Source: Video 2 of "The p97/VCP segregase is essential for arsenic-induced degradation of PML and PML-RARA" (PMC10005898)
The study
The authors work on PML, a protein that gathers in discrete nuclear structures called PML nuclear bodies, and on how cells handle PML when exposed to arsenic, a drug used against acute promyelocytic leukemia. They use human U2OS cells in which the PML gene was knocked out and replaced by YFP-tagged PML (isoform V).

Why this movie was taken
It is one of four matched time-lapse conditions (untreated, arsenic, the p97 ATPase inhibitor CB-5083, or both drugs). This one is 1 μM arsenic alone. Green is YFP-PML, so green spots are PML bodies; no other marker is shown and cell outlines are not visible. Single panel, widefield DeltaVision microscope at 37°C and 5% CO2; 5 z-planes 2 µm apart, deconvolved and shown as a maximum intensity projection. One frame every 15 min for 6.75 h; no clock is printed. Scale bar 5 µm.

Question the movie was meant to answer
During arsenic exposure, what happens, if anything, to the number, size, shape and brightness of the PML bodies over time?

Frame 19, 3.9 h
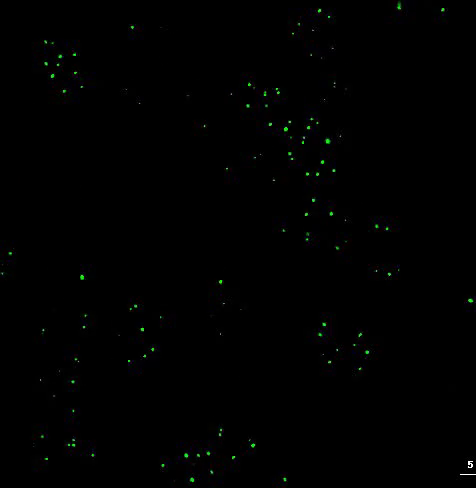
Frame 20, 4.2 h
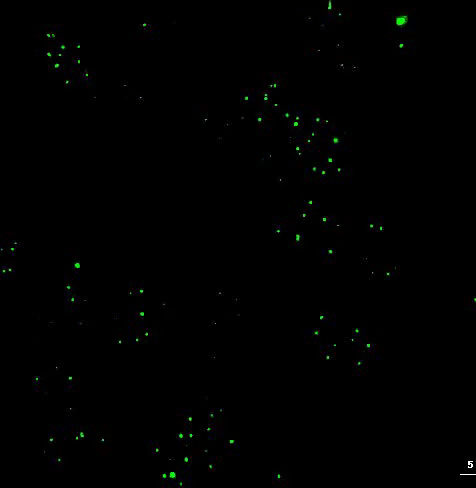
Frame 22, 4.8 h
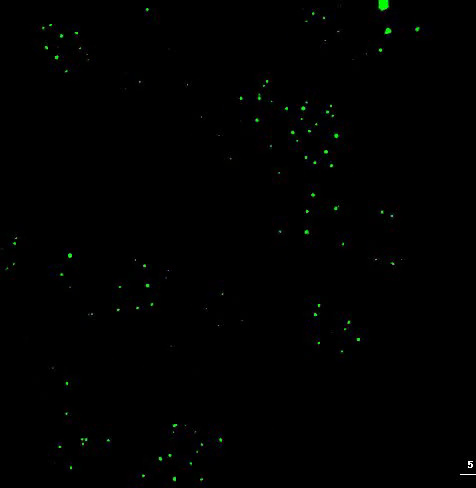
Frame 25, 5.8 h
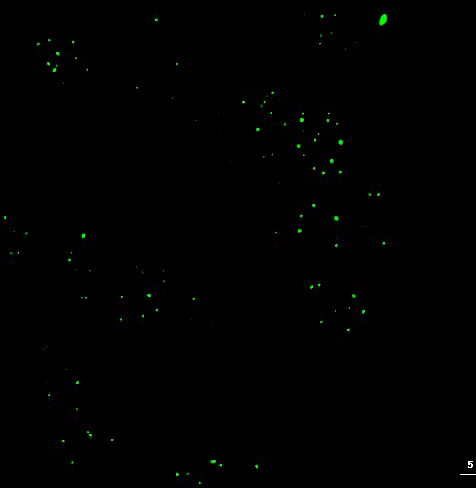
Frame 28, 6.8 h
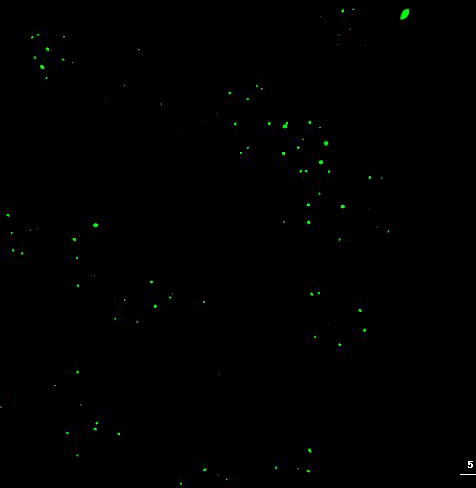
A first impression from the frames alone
One or two PML bodies hold or gain PML while the rest of the same nucleus erodes. Seen: by 5.8-6.8 h two neighbouring bodies stand out as the largest in the central nucleus. The lower one was medium-sized through about 5.5 h, then looks larger at 5.8 h and stays so for four frames, while many other bodies in that nucleus are small or dim. No close merger partner is obvious just before it grows. The earlier notes report overall loss and do not follow this divergence within one nucleus. Inference: PML released from small bodies may be recaptured by larger ones (ripening-like transfer), or some bodies may be poorly served by RNF4, p97 or proteasome. The population average would then hide PML moving between bodies. A tilt that brings these two bodies into focus is the main alternative.

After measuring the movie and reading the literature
One nuclear spot brightens while others fade
In one arsenic-treated nucleus the three largest PML spots stayed the largest while smaller ones faded, but only one of the three brightened late, back to a level it had shown before, and nothing shows PML moving between spots.

PML bodies in these cells vanish under arsenic, and the first reader noticed that in one central nucleus two bodies seemed to hold or gain PML while the others faded. The decisive test, 3D brightness from raw stacks, cannot be run on this projected movie. I followed three large bodies through frames 7-28.

The pattern is half right. One of the three gains late: the lower body reads 26-29 units in frames 21-24, then 32, 40, 39 and 35, and its area and width rise too. The upper body does not gain, and a third, at upper left, is just as large and steady. These three are the largest at frame 7 and still at frame 28, while the rest of the nucleus falls from 272 to 107. Much of the impression is survival of bodies that were always large.

The late rise is weak evidence. The lower body measured 33-47 in frames 7-13, so it returns to an earlier value. A body in the next cell jumped from 26 to 44 and fell to 28 within four frames. Gains of 1.3-fold occur in 3% of bright-body windows here and 7% in untreated cells. The five planes are 2 um apart, so a small body can change brightness by moving between them (inference). Against an optical cause, the rise lasts four frames, follows a quiet plateau, and is not shared by the other two bodies. No visible neighbour disappears, but one above or below is not excluded.

Something broader is suggested. In V2 the median small body loses about 14% per hour (n=29), and the 13 tracked bodies above 25 units show almost no median loss; V6 has the same ordering, V10 does not cleanly. Ranges overlap, only long tracks count, and display compression pushes the same way. Surface erosion alone would suffice.

One V6 body is the clearest case: it climbs from 70 to about 100 and ends at 80 while the rest of its nucleus falls from 229 to 97. Over half of its gain came while nearby bodies dropped from 10 to 7, so early mergers are possible, and none of 12 large V6 tracks passed the 1.35-fold criterion with the smaller aperture. V10 shows no such survivor.

The paper plots only averages: mean size flat and count halved in Fig. 3B, mean size falling in Fig. S4C. The nearest paper, PMC12002637, reports similar averages. PML-V exchanges slowly but measurably, so supply through the nucleoplasm is possible. Its source is untested; ripening-like transfer is not shown.

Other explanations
1. Transfer of PML from small to large bodies (ripening-like), about 10%. For: the gain (~+10) is smaller than the loss elsewhere in the nucleus (~-20 to -27, frames 23-27), so the budget allows it; the V6 body grows while its nucleus loses PML. Against: loss ran for hours with no gain in these three bodies; only 1 of 3 gains. Needed test, marked PML seen arriving, does not exist here.
2. New or diffuse PML captured, about 12%. For: tracked bodies in untreated V1 gain about 6-9% per hour below 40 units; arsenic enlarges bodies before degradation (PMC3445614, abstract only). Against: a shared supply should feed the other two large bodies. Synthesis and diffuse signal were not measured.
3. Merger, in 3D or in projection, about 15%. For: the upper-left body and a small one overlap in frame 28. Against: the two nearest neighbours of the lower body remain visible in frames 24-26. A body above or below it is not excluded.
4. Poor service by RNF4, p97 or proteasome, about 3%. Explains holding, not gain; no marker present.

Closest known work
Nearest: PMC12002637 (opened by keyword): same YFP-PML-V design and arsenic, 15 h; mean size unchanged, count and intensity fall. Same: loss by count with size kept. Differs: averages only in the passages read; what is left as new is the fate of single bodies.
PMC3889398 (opened by keyword): arsenic on single isoforms; PML-V most readily degraded, hollow SUMO shells at 24 h; fixed and population data.
PMC9122205 (opened by keyword): GFP-PML in CHO cells; no change at 2 h, bodies agglomerate after 24 h arsenic. Different cells, and clustering.
PMC2854101 (opened by keyword): GFP-PML-V exchanges very slowly (~40% recovery in 20 min; residence 947 s), yet fast enough not to forbid exchange over hours.
PMC3445614 (abstract only): arsenic increases body size; RNF4-linked degradation.
One search for ripening in PML bodies returned nothing relevant.

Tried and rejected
Automatic linking lost or swapped bodies in crowded nuclei (a false x2.96 'gain' at (282,142)), so key traces were followed by eye and measured in a check. Reading frames 1-6 as dissolution was rejected: V1 and V4 dim and recover similarly. Upper body as a gainer rejected (x1.01). Field-wide focus step as sole cause rejected: total signal drops at frame 24 but the other two large bodies do not change. Mass balance rejected as a test because of clipping and z sampling. Tilt cannot be measured from a projection.

